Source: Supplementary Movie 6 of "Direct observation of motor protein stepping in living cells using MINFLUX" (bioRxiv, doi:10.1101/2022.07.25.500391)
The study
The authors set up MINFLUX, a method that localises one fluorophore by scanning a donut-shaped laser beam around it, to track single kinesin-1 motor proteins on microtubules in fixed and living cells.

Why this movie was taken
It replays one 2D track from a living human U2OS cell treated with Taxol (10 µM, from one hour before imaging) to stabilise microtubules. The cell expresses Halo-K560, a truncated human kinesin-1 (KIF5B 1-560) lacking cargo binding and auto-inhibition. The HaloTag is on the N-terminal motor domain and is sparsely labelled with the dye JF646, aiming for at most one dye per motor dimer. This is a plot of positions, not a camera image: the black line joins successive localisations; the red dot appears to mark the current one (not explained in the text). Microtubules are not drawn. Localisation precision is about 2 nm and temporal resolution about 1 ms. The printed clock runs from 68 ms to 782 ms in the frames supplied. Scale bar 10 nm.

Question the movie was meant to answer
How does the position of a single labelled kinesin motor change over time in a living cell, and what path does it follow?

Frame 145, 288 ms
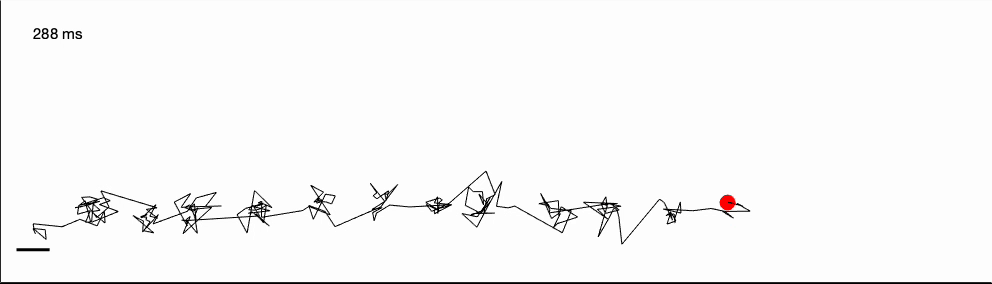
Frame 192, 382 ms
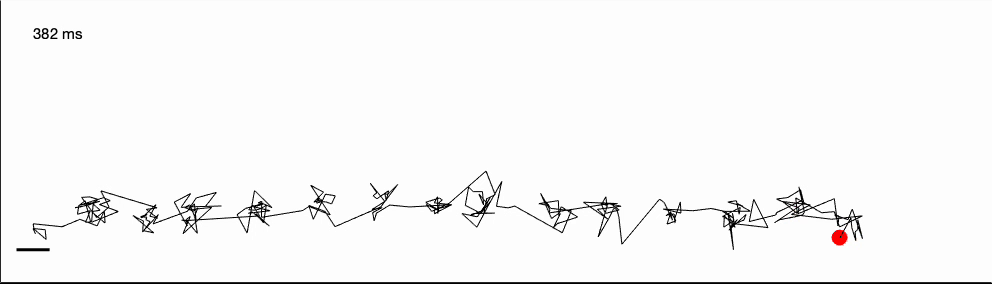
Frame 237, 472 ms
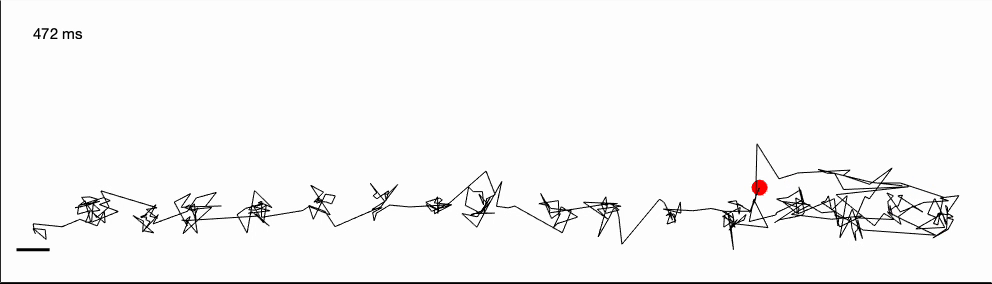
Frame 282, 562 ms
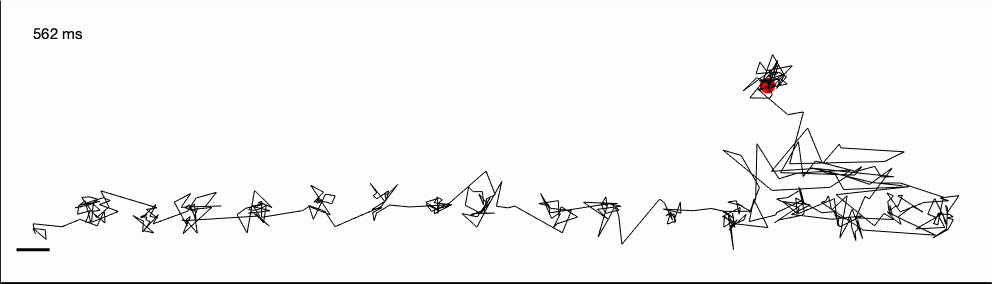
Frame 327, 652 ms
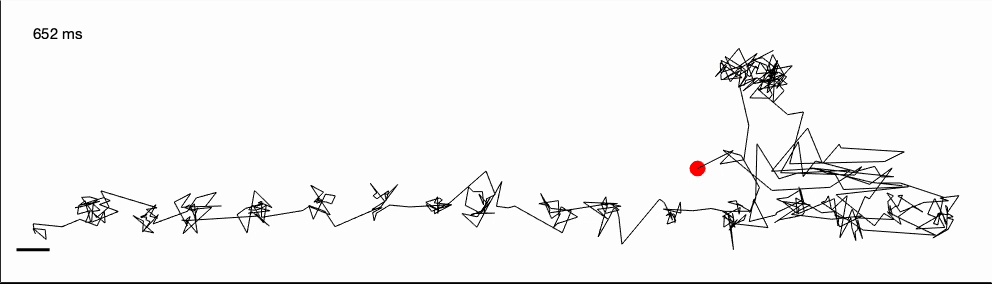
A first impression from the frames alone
Fast shuttling, mainly along the track, after loss of stepping: possible one-dimensional diffusion of a weakly bound kinesin in a living cell. Seen: from about 448 to 508 ms the head runs back and forth over some 55 nm, with long lines mostly parallel to the old track, sideways scatter much smaller than the axial range, and no tight dwells. Known: a head tethered to a firmly bound partner should not cover this range. Inference: the strong anisotropy suggests motion guided by the microtubule surface, as expected for a dimer with both heads weakly bound. Axial sliding or bending of the microtubule is an alternative.

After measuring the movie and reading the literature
A kinesin wanders along its track after stepping
In one track from one living cell, a kinesin that had stepped regularly for about 450 ms wandered back and forth for some 60 ms over about 56-66 nm, mostly parallel to its old path, before dwelling about 42 nm to the side; a loosely bound motor diffusing along a microtubule could do this, but the track alone cannot prove it.

What could not be tested comes first. The movie is a drawn track: no microtubule, height, photon count or lattice marker. Binding state and cause are therefore inference, from one event in one track.

A walking kinesin head should sit still, jump about 16 nm, and sit still again. This one does so for about 450 ms. Then, for roughly 60 ms (frames 225-255), it runs back and forth over 56-66 nm, mostly beside its old path, loses about 50 nm of progress, and ends in a dwell of about 130 ms on a line about 42 nm to the side.

The wandering is real on these data. Moves per 2 ms are 12.9 nm along the axis and 6.5 nm across, against 5.9 and 4.1 nm during the run, without more gaps. Axial spread grows from 108 to 359 nm2 over about 6.5 ms while lateral spread levels off near 70. A head swinging quickly around a fixed point would give unrelated successive positions, which simulation rejects.

The alignment with the track is weaker than it looks. The uncorrected p is 0.0001, but the segment was picked by eye; corrected for scanning the post-run track it is 0.08. The anisotropy rests on a few large moves: dropping the six largest of 56 lowers the ratio from 3.1 to 1.5. Both halves do agree (4.2 and 3.7).

The simplest story is a weakly bound motor drifting along the lattice with D about 0.03-0.06 um2/s, then catching a neighbour in the thick bundle on which the track lies. I give this 0.4. A bounded slow walk fits slightly better than a free one, so rebinding, diffusion between bundled filaments or a slow tethered swing remain open. A full-length track in Fig. S4 ends in a fan resembling such a swing. Localisation artefact is not excluded.

The paper draws the segment (Fig. 2Gd) but leaves it out of the time plot (Fig. 2Hd) and does not discuss it in the text read. It recurs clearly in none of three other movies and is evident in one of the four K560 tracks in Fig. 2G.

The mechanism is not new. MINSTED work proposes that kinesin-1 diffuses along the microtubule surface between protofilaments, and trap studies propose a weakly bound slip state. What remains new is a single candidate excursion followed at 1-2 ms in a living cell. Pooling the endings of the paper's 330 K560 tracks would show whether such excursions are common and track-aligned.

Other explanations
(1) Repeated unbinding and rebinding, or confined diffusion in the space between bundled microtubules: 0.27. Favoured by heavy-tailed moves, the dependence of alignment on a few large moves and the better bounded fit; not separable from sliding. (2) Motor held by its stalk or another partner while the heads swing: 0.13. The range is about twice a roughly 33 nm K560 stalk (established knowledge, inference) and full-length track S4B-3 ends in a curved fan. A swing that relaxes within 1 ms is rejected; a slow, bounded one is not. (3) Localisation artefact (second emitter, recentring lag, defocus): 0.13. Last iteration L = 75 nm with a CFR limit of 0.9 to reject multiple emitters and no excess of gaps, but photon data are not available. (4) Axial sliding or bending of the microtubule: 0.05. Needs 10-25 nm both ways in 1-2 ms although dwells before and after are tight; not directly tested. (5) Tethered head with its partner firmly bound: under 0.02, range too large (established geometry).

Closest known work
Nearest opened: PMC11009101 (MINSTED tracking of kinesin-1; passages). Off-axis shifts up to 26 nm are read as the motor detaching from its protofilament, diffusing along the microtubule surface weakly bound and re-engaging. Same idea and similar resolution; the passages infer diffusion from shifted stepping and report no extended shuttle. Left as new: one candidate excursion, about 60 ms long and followed at 1-2 ms, in a living cell. Also opened in passages: PMC7732724, kinesin-1 slips back from a weakly bound ADP-ADP state, in an optical trap under load; PMC13384492, slip state before detachment for kinesin-1, -2 and -3 and diffusive episodes for kinesin-3, in vitro; PMC11136979, MINFLUX of kinesin-1 switching microtubules in fixed neurites, no diffusive shuttle in passages read. Openings only, from searches: PMC4791394, diffuse movement of 50% of phosphomimetic KIF5C(1-560) in neurons; PMC7913626 and PMC3572960, biased Brownian motion of KIF1A in simulations. Sudhakar 2021 appears only as a citation in a check and was not opened.

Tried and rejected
Rejected: loss of signal as the cause (gaps not increased); fast swinging about a fixed point; under-sampling as the cause of the anisotropy (refitted vertices and dots agree). Not rejected: chance alignment after searching (scan p = 0.08), bounded slow motion, rebinding. The same measure reports near-isotropy elsewhere in the track (dwell 1.2, late roaming 1.1). A first vertex test was spoiled by the changing clock text and redone. Movie 7 comparison is crude.

